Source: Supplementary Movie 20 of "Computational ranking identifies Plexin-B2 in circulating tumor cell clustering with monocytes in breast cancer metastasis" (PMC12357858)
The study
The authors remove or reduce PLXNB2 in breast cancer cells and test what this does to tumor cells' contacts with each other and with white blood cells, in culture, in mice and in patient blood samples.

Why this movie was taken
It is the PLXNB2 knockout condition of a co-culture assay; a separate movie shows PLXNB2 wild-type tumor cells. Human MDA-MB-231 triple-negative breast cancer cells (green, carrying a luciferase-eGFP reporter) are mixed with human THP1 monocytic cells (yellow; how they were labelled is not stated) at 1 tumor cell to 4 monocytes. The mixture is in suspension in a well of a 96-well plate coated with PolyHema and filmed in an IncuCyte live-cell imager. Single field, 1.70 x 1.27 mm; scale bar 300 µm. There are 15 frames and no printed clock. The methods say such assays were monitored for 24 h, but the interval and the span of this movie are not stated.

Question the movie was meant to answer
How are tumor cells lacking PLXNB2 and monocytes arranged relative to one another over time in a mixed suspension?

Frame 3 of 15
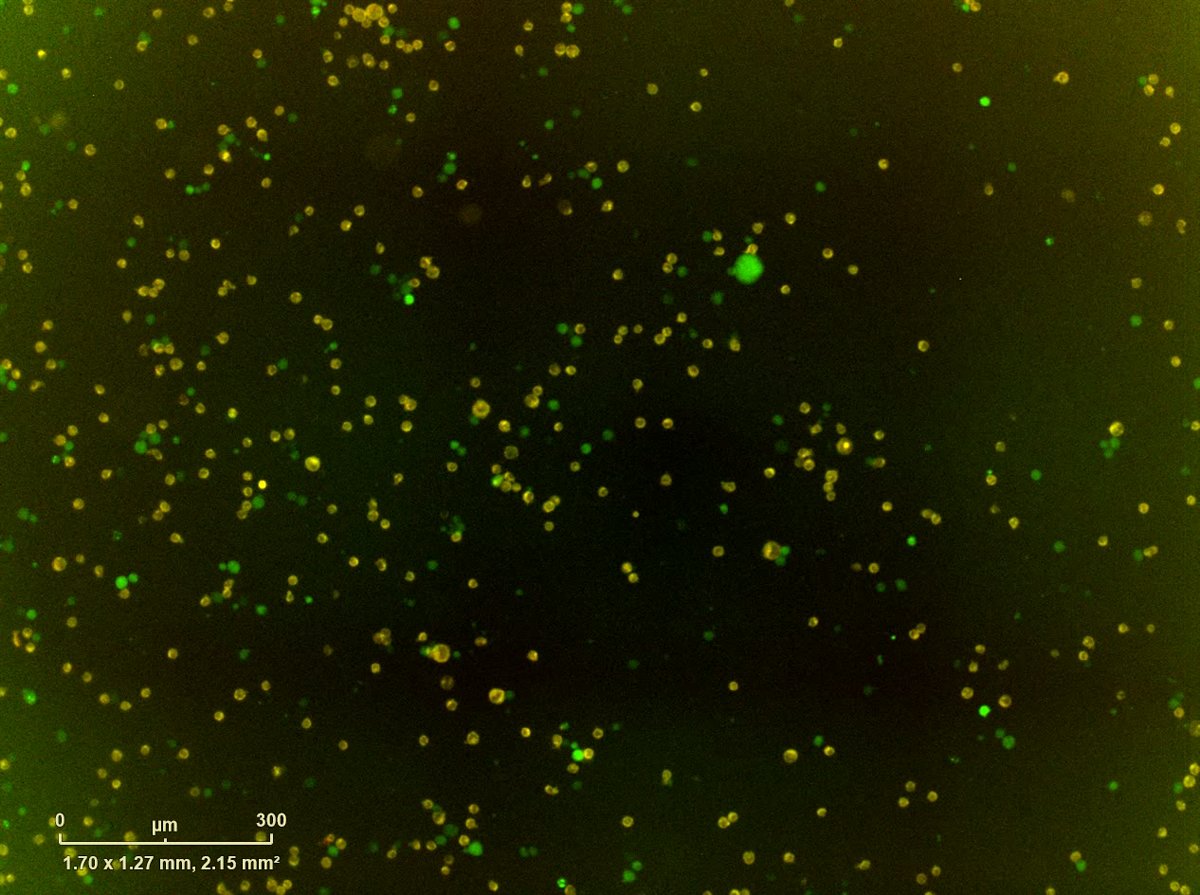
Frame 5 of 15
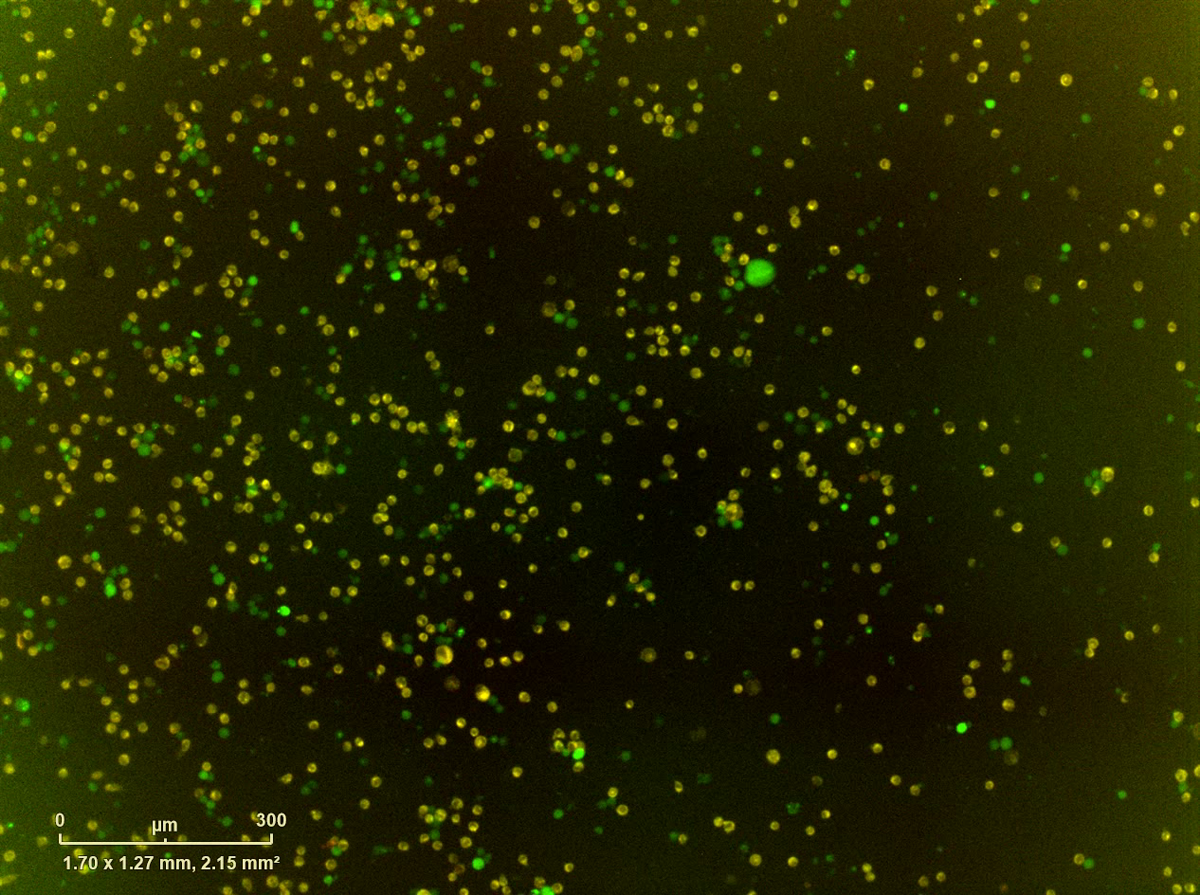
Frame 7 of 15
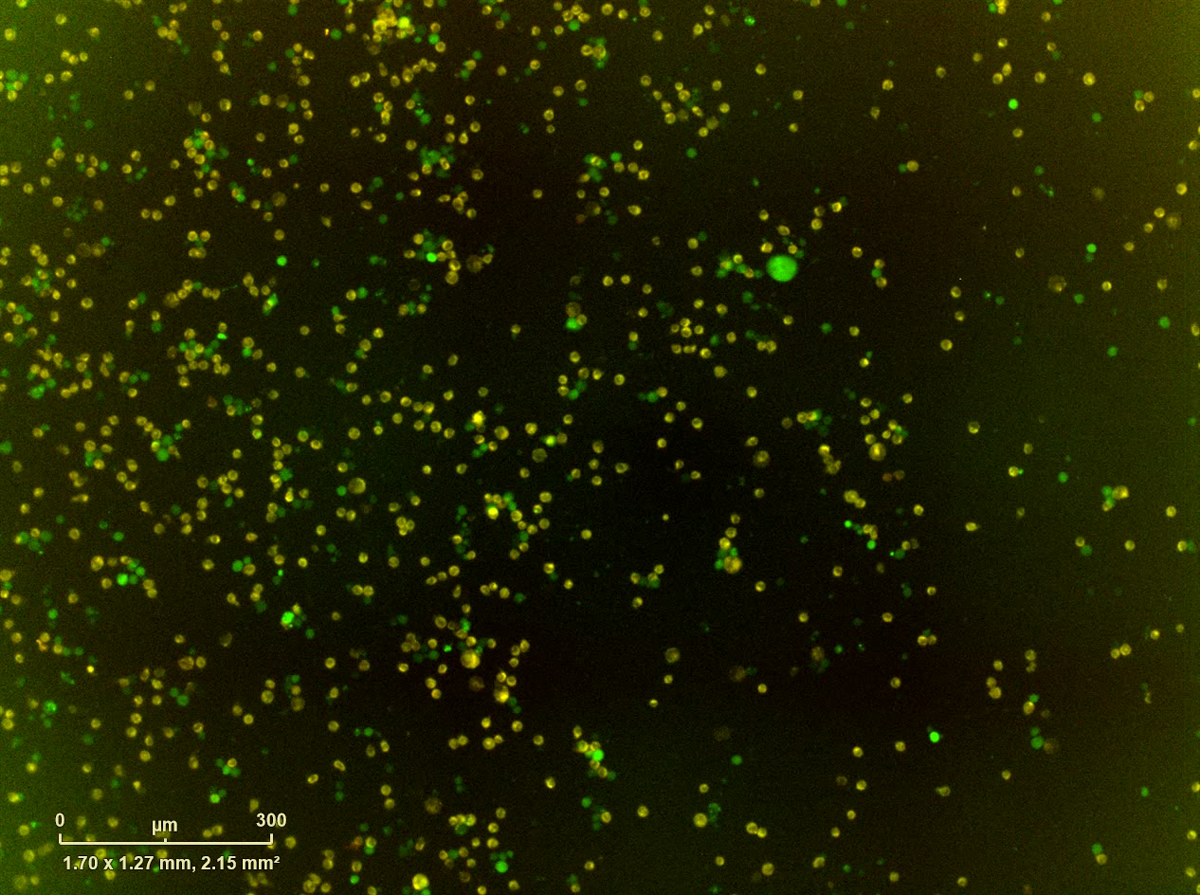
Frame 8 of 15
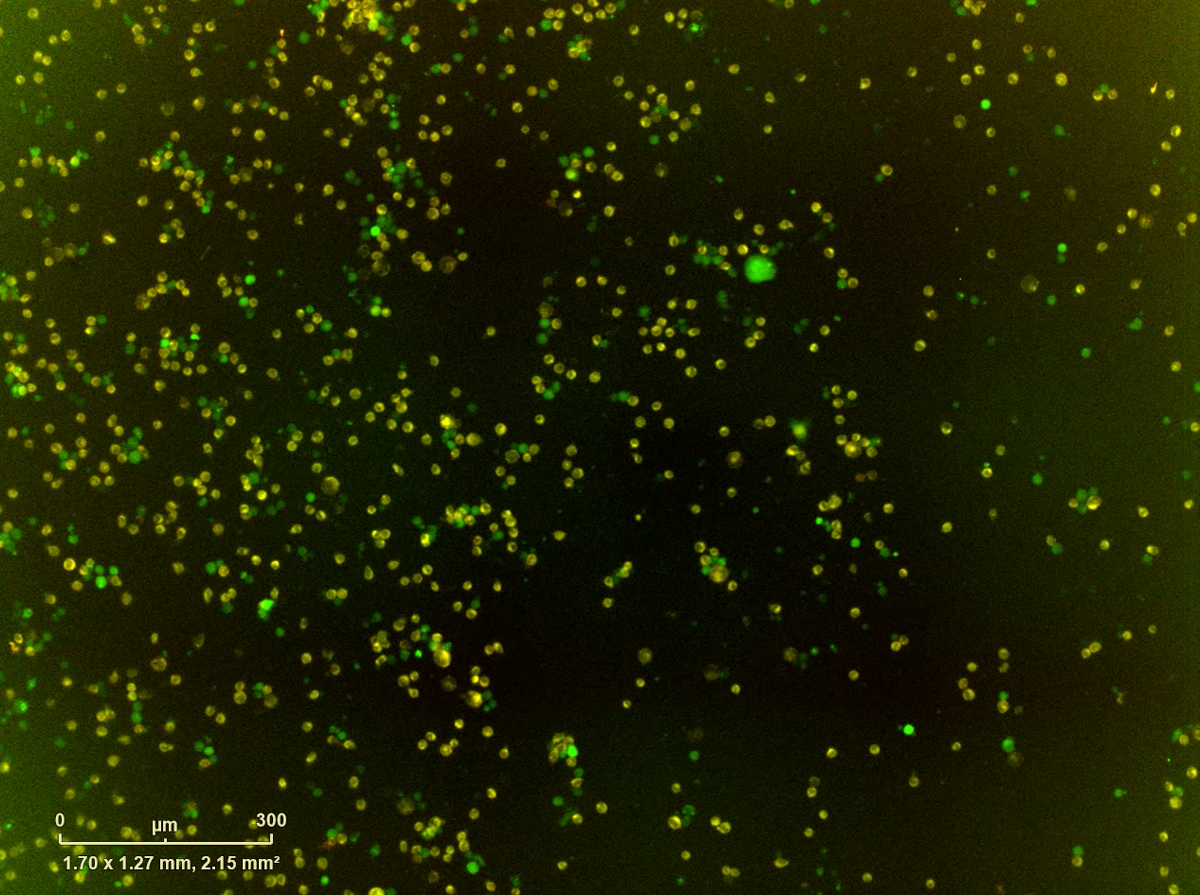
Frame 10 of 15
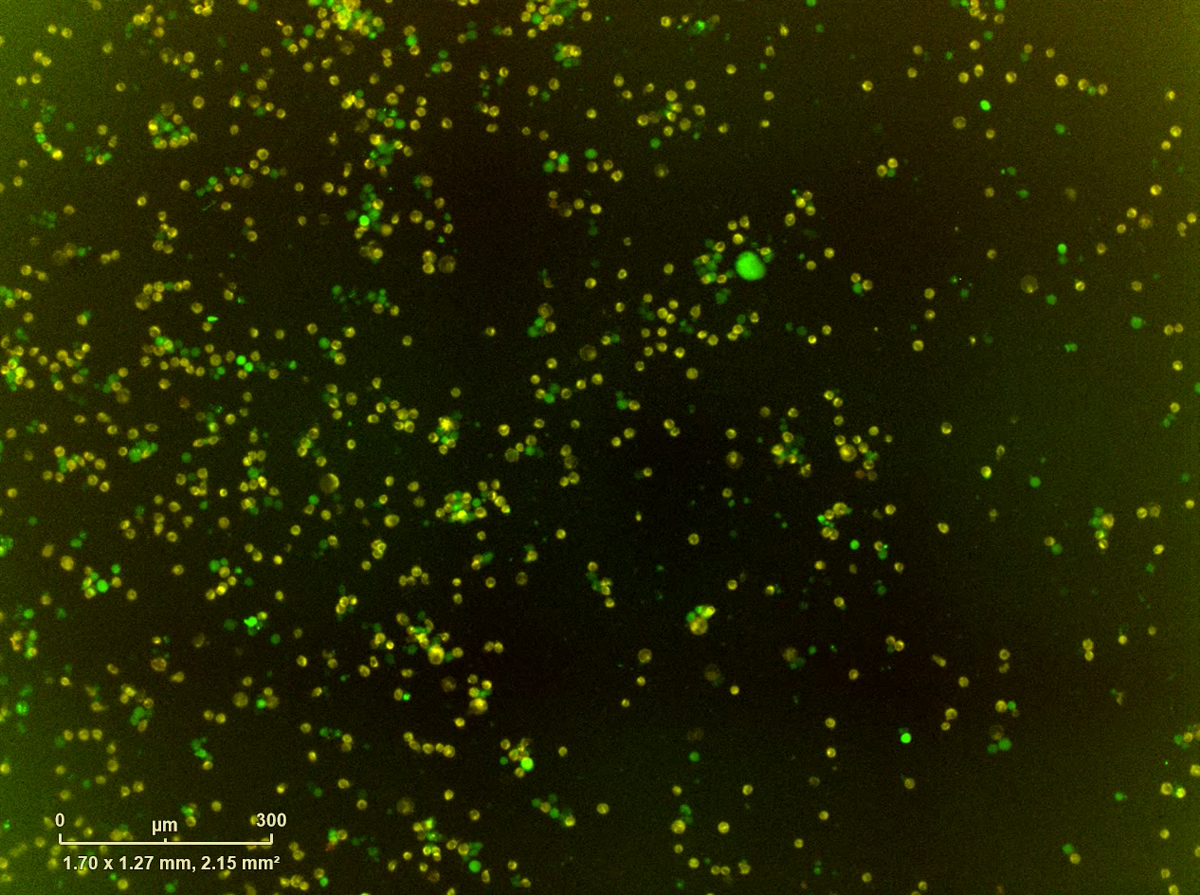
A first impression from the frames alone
One monocyte-tumor cluster travels persistently for about 300 µm through nearly stationary neighbors. Seen: measured against the stationary giant eGFP sphere to remove stage offsets, the cluster shifts by roughly 300 µm net (by eye from the contact sheets). From about frame 5 nearly every step goes the same way, down and toward the denser half of the field. The notes treat its moves as separate episodes showing adhesion, not as one persistent trajectory. Identity is inferred from its large monocyte plus attached tumor cells in successive frames. Established: monocytes can crawl in an amoeboid way with weak adhesion. Inference: the monocyte may be towing PLXNB2-null tumor cells, which would mean contacts strong enough to bear load. Rolling down a slope or drifting in flow could also explain it.

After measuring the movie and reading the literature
One monocyte-tumor cell cluster travels about 300 µm
In a dish where cells should not stick, 1 of 42 tracked mixed clusters, an unusually large monocyte with attached cancer cells, moved about 0.3 mm while most others stayed near their place; whether a cell in it was crawling and pulling the rest was not tested.

What cannot be settled comes first: the tests that would separate crawling from passive sliding, namely short-interval imaging, fixed clusters, a tilted plate and motility inhibitors, cannot be run on this movie, and the one polarity test available was not significant in its strict form.

The movement itself is real. PLXNB2-knockout breast cancer cells (green) and THP1 monocytes (yellow) lie over a surface meant to prevent sticking. One unusually large yellow cell, about 27 µm across and carrying green cells, can be recognised in every frame from 3 to 14. Frame-to-frame jumps of the whole field were removed. The cluster then travels 295 µm net along a 472 µm path, more than random turning would usually give (P=0.019; 0.003 from frame 5), uncorrected for having picked it. In a census of mixed clusters it is the only 1 of 42 to move more than 150 µm; the median is 25 µm. Reference cells moved 4-10 µm.

The first reader's description needs trimming. The path begins upward and includes steps to the right. Neighbours are not uniformly still: roughly a third of yellow cells move more than 21 µm per step.

Is the monocyte pulling? For: neighbours show no drift along the cluster's steps (-1.7 µm against 17-70 µm), and after six consecutive steps the tumor cells lay behind the large cell. Against: earlier and later steps do not fit, the permutation test gives P=0.24, the cell stays round, and three other large cells moved only 13-33 µm. Passive sliding also has support: the two next-farthest clusters, 110 and 105 µm, went down-left as well, though only 14 of 42 clusters did. I put active movement at about 60% and passive at about 30%. The carrier, the force on the contacts and any PLXNB2 effect are untested. The frame interval is unknown, so no speed is given.

None of four other movies gave a comparable large-cell track, but three have five distinct frames and two are crowded, so this says little.

The paper reports cluster area and number, not motion: Fig. 5, Supplementary Fig. S8, and passages of text, supplement and review. The behaviour would not be new in kind: NK cells sometimes drag target cells, and osteogenic cells drag breast cancer cells. What remains is one possible monocyte example, worth a short-interval repeat with live and fixed clusters on a level and a tilted plate.

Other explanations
(a) Passive rolling or sliding of a large loose cluster on a slope or in convection, about 30%. For: the two next-farthest of the 42 clusters, 110 and 105 µm, also went down-left (-95, +55 and -87, +59 µm), and the mean cluster displacement is (-13.6, +10.8) µm with s.e.m. (6.1, 6.9), this cluster included; local lab-frame drift about (-3.7, -3.8) µm/step points left and up, so it matches only the leftward part. Against: only 14 of 42 clusters ended down-left; no neighbour drift along the cluster's steps; this cluster also moved up and right. Stuck cells nearby cannot exclude it, because only loose clusters would slide. (b) Motility supplied by attached small THP1 or tumor cells, about 8%: small monocytes join from about f5, but the cluster already moved 47 µm in each of the two steps before. (c) Linking error, about 2%: unique size and form, and three trackings agree. (d) Stage offset, under 1%: removed, and reference cells moved 4-10 µm.

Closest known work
Nearest: PMC3945532 (opened, keyword passages): activated NK cells occasionally dragged attached target cells in microwells, data not shown; same kind of event, different leukocyte, imaged closely enough to see the carrier migrate. PMC7477119 (opened, keyword passages): breast cancer cells (MCF-7) stick to more mobile osteogenic cells and are 'dragged' ('migration-by-tethering'); adherent stromal carriers; RAW 264.7-derived osteoclasts did not increase MCF-7 motility. PMC11809343 (opened, keyword passages): MDA-MB-231TD cells with differentiated HL-60 neutrophils show enhanced migration through pores; bulk assay, and toward FBS the tumor cells are proposed as the carriers. PMC11068741 (opened, keyword passages): THP-1 amoeboid migration under confinement, no cargo. PMC12357858 (source, opened): cluster size and number only. Left as new: one possible monocytic-cell example with PLXNB2-null cargo on a non-adhesive surface.

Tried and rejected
Stage drift (uniform jumps removed); whole-field flow (mean -5 µm over nine steps for gated single-cell tracks); neighbour drift along the cluster's steps (none); linking error (three trackings agree). The first cluster-area tracker missed this cluster because its area cut was too high, so its output is not used; the census was redone with a lower cut and validated on this cluster. The first pair-displacement script failed and was redone. Rejected: a general rule that large cells or mixed clusters travel (3 other large cells 13-33 µm; 41 of 42 clusters under 150 µm). In the first version I said local drift pointed down-left; y increases downward, so it points left and up. Corrected here.

